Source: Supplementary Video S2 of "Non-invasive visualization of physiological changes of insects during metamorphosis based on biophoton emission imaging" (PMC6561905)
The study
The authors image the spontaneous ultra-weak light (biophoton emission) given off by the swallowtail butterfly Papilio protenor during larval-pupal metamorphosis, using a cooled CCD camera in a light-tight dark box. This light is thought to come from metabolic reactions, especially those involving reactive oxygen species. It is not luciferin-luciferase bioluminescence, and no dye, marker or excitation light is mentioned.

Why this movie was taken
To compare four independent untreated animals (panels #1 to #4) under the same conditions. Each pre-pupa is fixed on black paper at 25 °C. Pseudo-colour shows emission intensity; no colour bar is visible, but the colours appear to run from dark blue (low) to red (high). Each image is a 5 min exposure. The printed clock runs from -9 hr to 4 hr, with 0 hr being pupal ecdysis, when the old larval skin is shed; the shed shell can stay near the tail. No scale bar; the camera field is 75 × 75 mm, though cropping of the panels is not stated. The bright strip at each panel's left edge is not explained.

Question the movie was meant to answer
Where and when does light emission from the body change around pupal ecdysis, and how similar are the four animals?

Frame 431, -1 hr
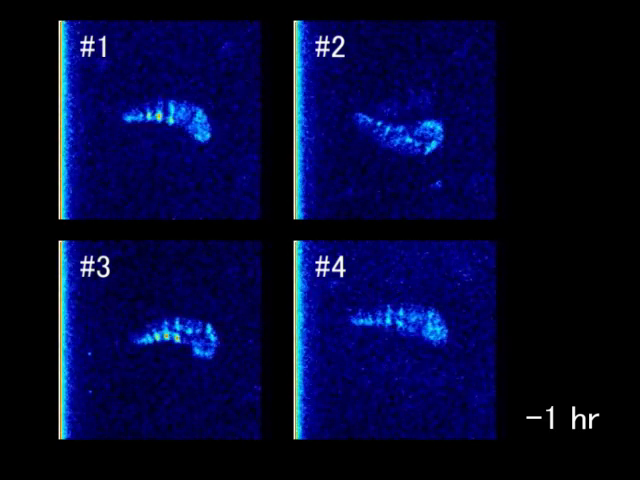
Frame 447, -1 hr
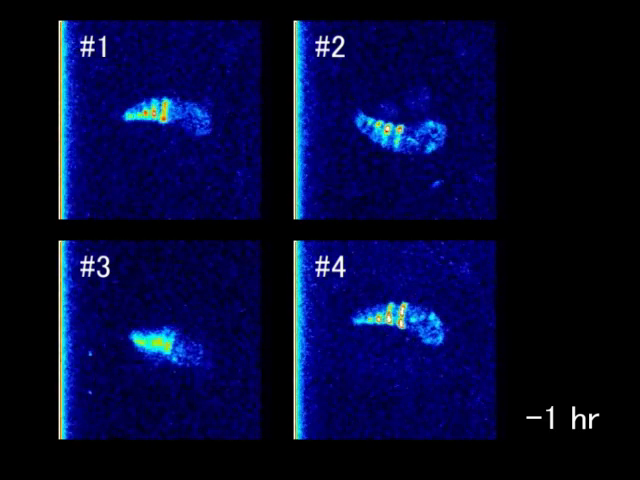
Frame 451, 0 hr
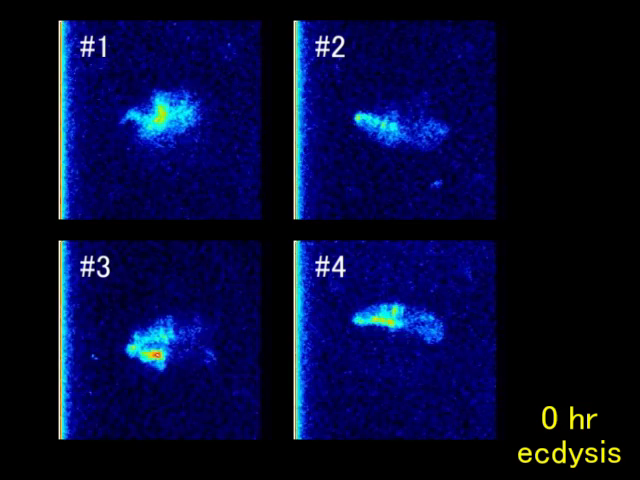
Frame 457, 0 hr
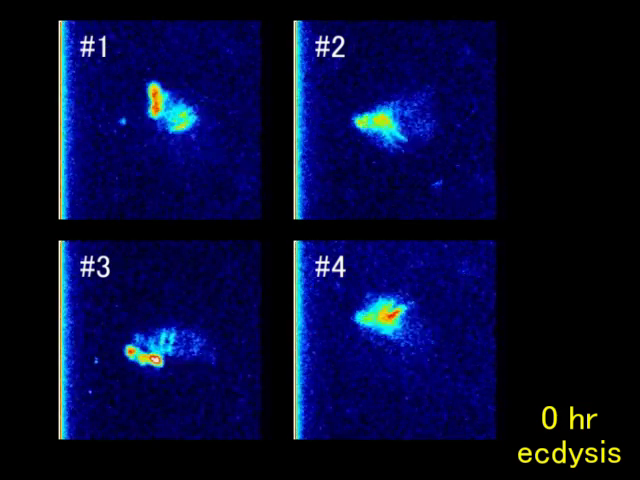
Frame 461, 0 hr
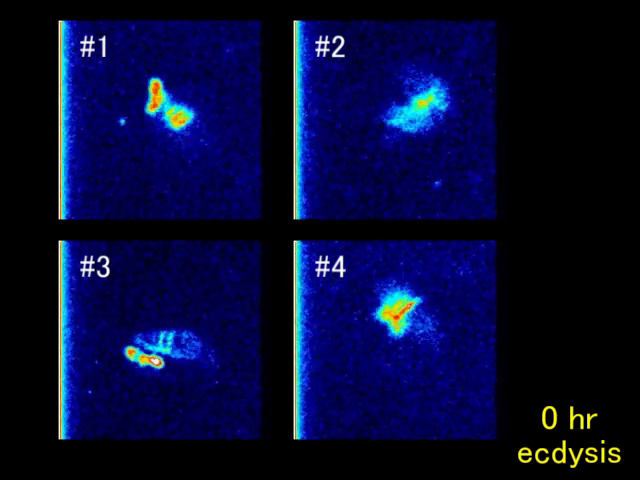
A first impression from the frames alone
The abdominal burst before ecdysis may come from the old skin and the space beneath it, and travel into the shed skin. Seen: intense segment-like foci arise in the abdomen, merge into a rearward glow, and are followed within minutes by an intense compact strip beside a dim pupal body. Strong light ends up in the strip and little stays on the abdomen; in #3 the strip forms where the last intense focus lay. Known: the moulting fluid between old and new cuticle can contain phenoloxidases, and the old tracheal linings are pulled out through the spiracles with the skin. Inference: air entering at segmental sites could start oxidation in the exuvial space, and the bunched skin would carry that chemistry away. This links the second burst and the persistent strip by one cause, whereas the notes treat them mostly separately and favour muscle or segment borders. Movement blur prevents direct tracking.

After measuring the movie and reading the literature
Glow before moulting may leave with shed skin
In all four swallowtails filmed, rows of spots on the abdomen light up faintly just before the moult, and afterwards the crumpled old skin holds about as much light as the burst had added while the front of the new pupa is darker than before; this fits light coming partly from the old skin, but the abdomen stays bright too and the transfer itself was not seen.

The test that would settle this, following each spot onto skin or body, cannot be run: every image sums 5 minutes, and the shedding movement is smeared. No skin was removed early and no moulting fluid was measured. What follows is indirect.

About half an hour before the old skin is shed, four of four prepupae develop a row of three to five abdominal spots. These hold position within a pixel or two and rise to roughly three to five times the earlier level. They are real.

Results against the reader's idea come first. Light does not leave the abdomen: after shedding, its rear part is two to three times brighter than before the burst in four of four, and #3 shows cross bands on the bare abdomen. Total light after shedding is 1.04 to 1.32 times the burst peak, so some light is new. The skin creeps brighter over the next 20 minutes in three animals. The strip in #3 lies below the former foci.

Three results favour a skin-side source. The shed skin holds 0.68, 0.88, 0.98 and 1.15 of the light that the burst had added; the last is inflated by overlap (correcting). The front of the fresh pupa has only 0.24 to 0.43 of the prepupal brightness in four of four, and a search for light outside the outline shows that a displaced head cannot account for this. This suggests that the general surface glow sat in, or just under, the old skin, though absorption by new cuticle was not tested, and it says little about the abdominal spots themselves. In one of four animals, #1, one image shows three spots shifted tailward by 3, 4 and 7 pixels inside an unchanged outline; moving tissue could do the same.

The source paper already shows the spots, the dark front and the glowing skin. It explains the skin by oxidation of old cuticle with moulting fluid and the spots by pre-ecdysis behaviour, without linking them. Movie S1 appears to repeat animal #1, so no independent repeat exists. Related work shows active phenoloxidase left by moulting fluid on new silkworm cuticle and oxygen-dependent light from seed coats. Nine searches found no report of the link.

I favour a mixed source: part of the light goes with the skin, part stays. That at least half of the burst is skin-side I put near 40%, or 35% for the full claim that it is also the same source as the later skin glow. Entry of air at segmental sites is untested. All counts are for four Papilio protenor at one moult.

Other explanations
(a) Two separate sources: body foci before, then fresh oxidation of the inner skin once exposed to air. For: total rises after shedding, skin creeps up, abdomen stays bright. Against: needs similar totals by chance in four animals. About 20%.
(b) New pupal cuticle or intersegmental membranes, seen through the old skin. For: bands on bare abdomen of #3; abdomen 2-3 times baseline in 4 of 4. Against: does not by itself explain the glowing skin or the dark front. About 20% as main source of the burst.
(c) Muscle or other metabolic activity of pre-ecdysis behaviour, the authors' reading. For: timing, segmental pattern. Against: the separated skin glows with no muscle; but this does not exclude muscle for the foci. About 20%.
(d) Optics: stacking of crumpled skin raises brightness per pixel, new cuticle could absorb light from within and darken the front, clipping hides peaks. Absorption was not tested; the authors report no visible colour change. Contributor, not likely the whole.

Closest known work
PMC6561905 (opened; nearest): same data and already 'oxidation of old cuticle with molting fluid' for the shed skin. New here: only the proposed link from the abdominal burst to that skin, the four-animal light budget, and the four-animal front dimming measured separately from skin.
PMC5671992 (opened): phenoloxidase from moulting fluid stays active on newly moulted silkworm cuticle; fits light on both skin and body; larval moult, no light measured.
PMC5031227 (opened): detached seed coats emit oxygen-dependent ultraweak light, most from the inner face; a plant analogy.
PMC8950211 (opened): in diamondback moth, peristalsis from the last segment pushes the old cuticle backward; no light.
PMC10899412 (opened, word search only): ultraweak emission review; one passage returned, not on insect moulting.

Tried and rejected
Late skin mask failed for #1 because the skin moved; replaced by a fixed early box. First budget missed the burst peak of #2 and #4 at f449; redone in a check, ratios changed from 1.16 to 0.88 and 1.37 to 1.15. Late-pupa values of #1 not used, mask off target. Reading strip spots as former foci rejected: crumpling gives the same. S1 as a repeat rejected: same animal. Nine searches found no light measurement of insect skin or moulting fluid other than the source; only openly licensed papers could be searched.

